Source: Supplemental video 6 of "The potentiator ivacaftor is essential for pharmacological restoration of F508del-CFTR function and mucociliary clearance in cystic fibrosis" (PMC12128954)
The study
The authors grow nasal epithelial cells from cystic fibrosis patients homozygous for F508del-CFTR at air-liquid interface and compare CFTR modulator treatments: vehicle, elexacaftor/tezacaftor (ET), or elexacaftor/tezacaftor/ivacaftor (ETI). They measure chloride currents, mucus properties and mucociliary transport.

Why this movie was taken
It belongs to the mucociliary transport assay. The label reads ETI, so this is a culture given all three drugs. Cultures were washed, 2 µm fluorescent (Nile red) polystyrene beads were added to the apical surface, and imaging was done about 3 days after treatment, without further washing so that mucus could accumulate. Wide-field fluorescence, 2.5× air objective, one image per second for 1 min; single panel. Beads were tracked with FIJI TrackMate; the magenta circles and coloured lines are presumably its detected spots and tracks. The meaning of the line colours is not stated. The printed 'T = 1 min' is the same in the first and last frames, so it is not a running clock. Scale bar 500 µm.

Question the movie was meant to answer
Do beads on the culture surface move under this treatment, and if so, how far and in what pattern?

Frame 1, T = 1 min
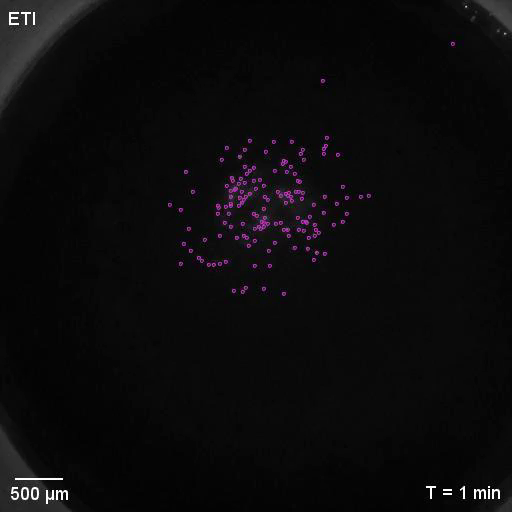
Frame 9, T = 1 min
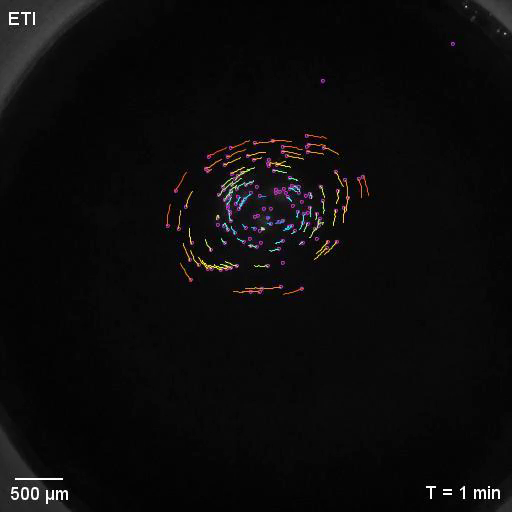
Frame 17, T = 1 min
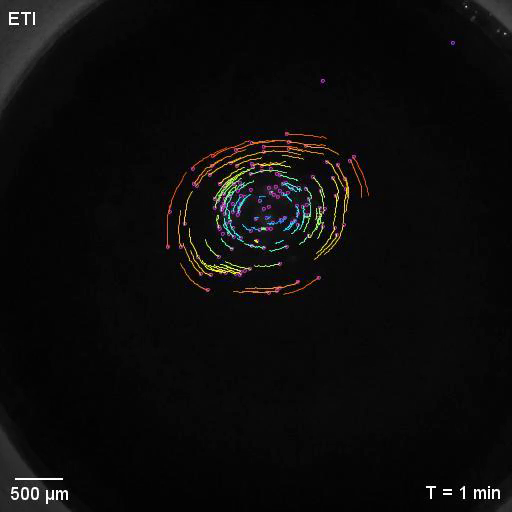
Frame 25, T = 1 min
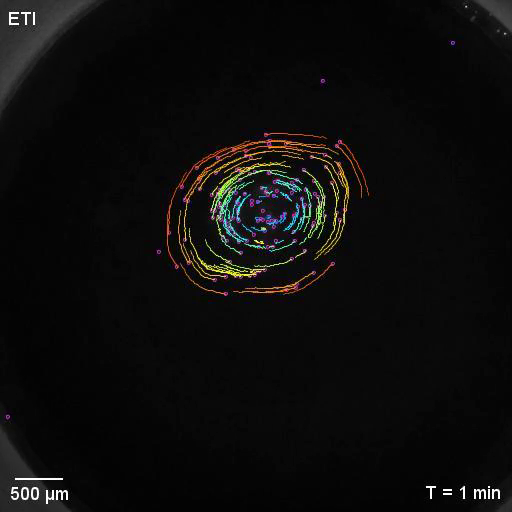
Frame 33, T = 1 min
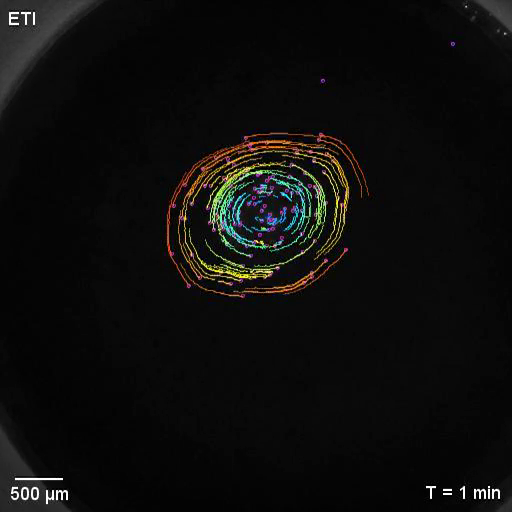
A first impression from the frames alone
Nearly all beads lie inside the closed swirl, and the patch edge is itself a flow path. Seen: of well over 100 detections in frame 1, only two steady ones lie outside a patch about 2 mm across. When the tracks fill in, the edge of that patch matches the outermost circulating path. The oval stays fixed in space while beads move a quarter-turn around it, so it is not a rigid raft spinning in place; such a raft would carry its oval outline round with it. Inference: the surface flow has probably sorted beads onto closed paths earlier, making the swirl a trap for particles and mucus. A bead droplet placed here and then smeared by the swirl would look similar. If trapping is real, faster transport in vitro could mean faster accumulation rather than clearance. No net inward drift is visible during this minute.

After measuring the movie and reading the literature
Beads confined to one rotating mucus patch
In one film of a drug-treated cystic fibrosis nasal culture, 111 of 113 detected beads circle inside a 2 mm oval that turns about every four minutes, but a one-minute film cannot tell whether the swirl gathered them or merely kept the ones that landed there.

What decides between trapping and mere retention, bead positions from the time of seeding, was not filmed, so the cause is untested. The pattern itself is real in this one ETI culture: 111 of 113 detected beads lie inside one off-centre oval about 2 mm long, and the two outside are stuck. Searching the raw image outside the patch gives 2 spots here but 29 and 32 in the vehicle and ET movies.

The beads move as a sheet. Speed climbs nearly in proportion to distance from the axis, to about 27 um/s at the edge, so the patch turns at nearly one rate, once in about 231 s. An elliptical flow fits better than rigid turning, though 28% of tracks prefer a circle. The first reader was right that it is not a strictly rigid raft. Mucus patches turning at constant angular rate were already described in bronchial cultures.

The step to a trap is where the evidence stops. Beads were added before treatment, about three days before filming, roughly 1,100 turns if the rate held. Any starting patch should by then be smeared onto closed orbits, so an edge matching the outer orbit is expected whatever the cause. The stated 1,500 beads/cm2 from 660 beads/uL means about 500 beads in under 1 uL, a drop that could itself be about 2 mm wide unless diluted further.

For gathering: detections within 1 mm are 35 of 72 in vehicle, 90 of 126 in ET and 108 of 113 in ETI; vehicle beads cover the field in Fig. S3; ETI patch density is about three times nominal; and the ETI patch in Fig. S3 looks slightly smaller on day 6 than day 4. Against it: the ET core is as dense though turning is twelve times slower, the ET ring in Fig. S3 keeps its size after ivacaftor, and measured drift is outward if anything (+0.39 +/- 0.20 um/s). That drift test is weak, since gathering over three days needs only about 0.5 um per minute. Each condition is one culture.

I favour retention of unevenly seeded beads in a swirling sheet (about 50%) over active gathering (about 35%). The paper plots the tracks in Figs. 4C and S3 and, in the passages read, reports only speed; I read the legend of Fig. S2 but not its image. Simulations already show particles trapped in elliptical swirls. That speed on a closed loop is not clearance follows from known swirl behaviour.

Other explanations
(1) Active gathering by net inward surface drift, the first reader's idea (about 35%). For: 35 of 72, 90 of 126, 108 of 113 within 1 mm from vehicle to ET to ETI (one culture each); density about 3 times nominal; in Fig. S3 the ETI patch is, by eye, about 44 x 50% of panel width on day 4 and 43 x 41% on day 6, if the same filter. Against: measured drift is outward if anything (+0.39 +/- 0.20 um/s); a swirl does not concentrate particles without convergence; ET's core is as dense as ETI's despite much slower rotation (though even ET could have made about 90 turns in 3 days); the ET ring in Fig. S3 stays about 51% of panel width after a day of ivacaftor. The null is weak: 2 mm in 3 days needs 0.008 um/s, about 0.5 um per minute.
(2) The patch is the edge of a discrete mucus raft, other beads having gone to the wall or out of view (about 10%). For: near-rigid rotation, maximal edge speed, far fewer beads than ~500 seen. Against: orbits are elliptical, so the raft must deform; no raft border is visible.
(3) Overlay or detection artefact (under 5%). Against: outside beads are found in the other two movies and not here.
(4) Strictly rigid raft: disfavoured by the elliptical fit, though 28% of tracks prefer a circle.

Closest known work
Nearest: PMC5799192 (opened, passages): bronchial cultures with swirls up to the whole chamber; mucus patches rotating at constant angular velocity, rigid-like, for more than 24 h. Same: flow type and uniform rate. Differs: bronchial, no CFTR drugs; the passages read give no bead confinement after days. Left as new: only the near-complete bead confinement in one ETI nasal culture, itself visible in the source paper's Fig. 4C and unremarked in the passages read.
PMC12779159 (opened, passages): simulated cilia carpets; particles temporarily trapped in swirls, and at one phase lag all 'effectively trapped' in an elliptical swirl. Differs: Newtonian model, short times.
PMC4975472 (opened, passages): model of swirling culture mucus with secondary radial flow; a candidate gathering mechanism, not shown here.
PMC12447859 (opened, passages): protocol noting mucus often accumulates at the insert edge.
PMC7242329 and PMC11863070: seen in search only, not opened.

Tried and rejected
Detection artefact: rejected by raw-spot search. Strictly rigid raft: disfavoured. Inward drift: not resolved, sign outward, and the test is underpowered. Comparing bead-cloud orientation across frames: dropped, because detections fall from 113 to 40 as track lines cover markers. The simple tracker lost fast beads, so tracking was repeated with a flow predictor; this could favour beads that follow the fitted flow. ET and vehicle flow fits are rough (R2 0.76-0.82).

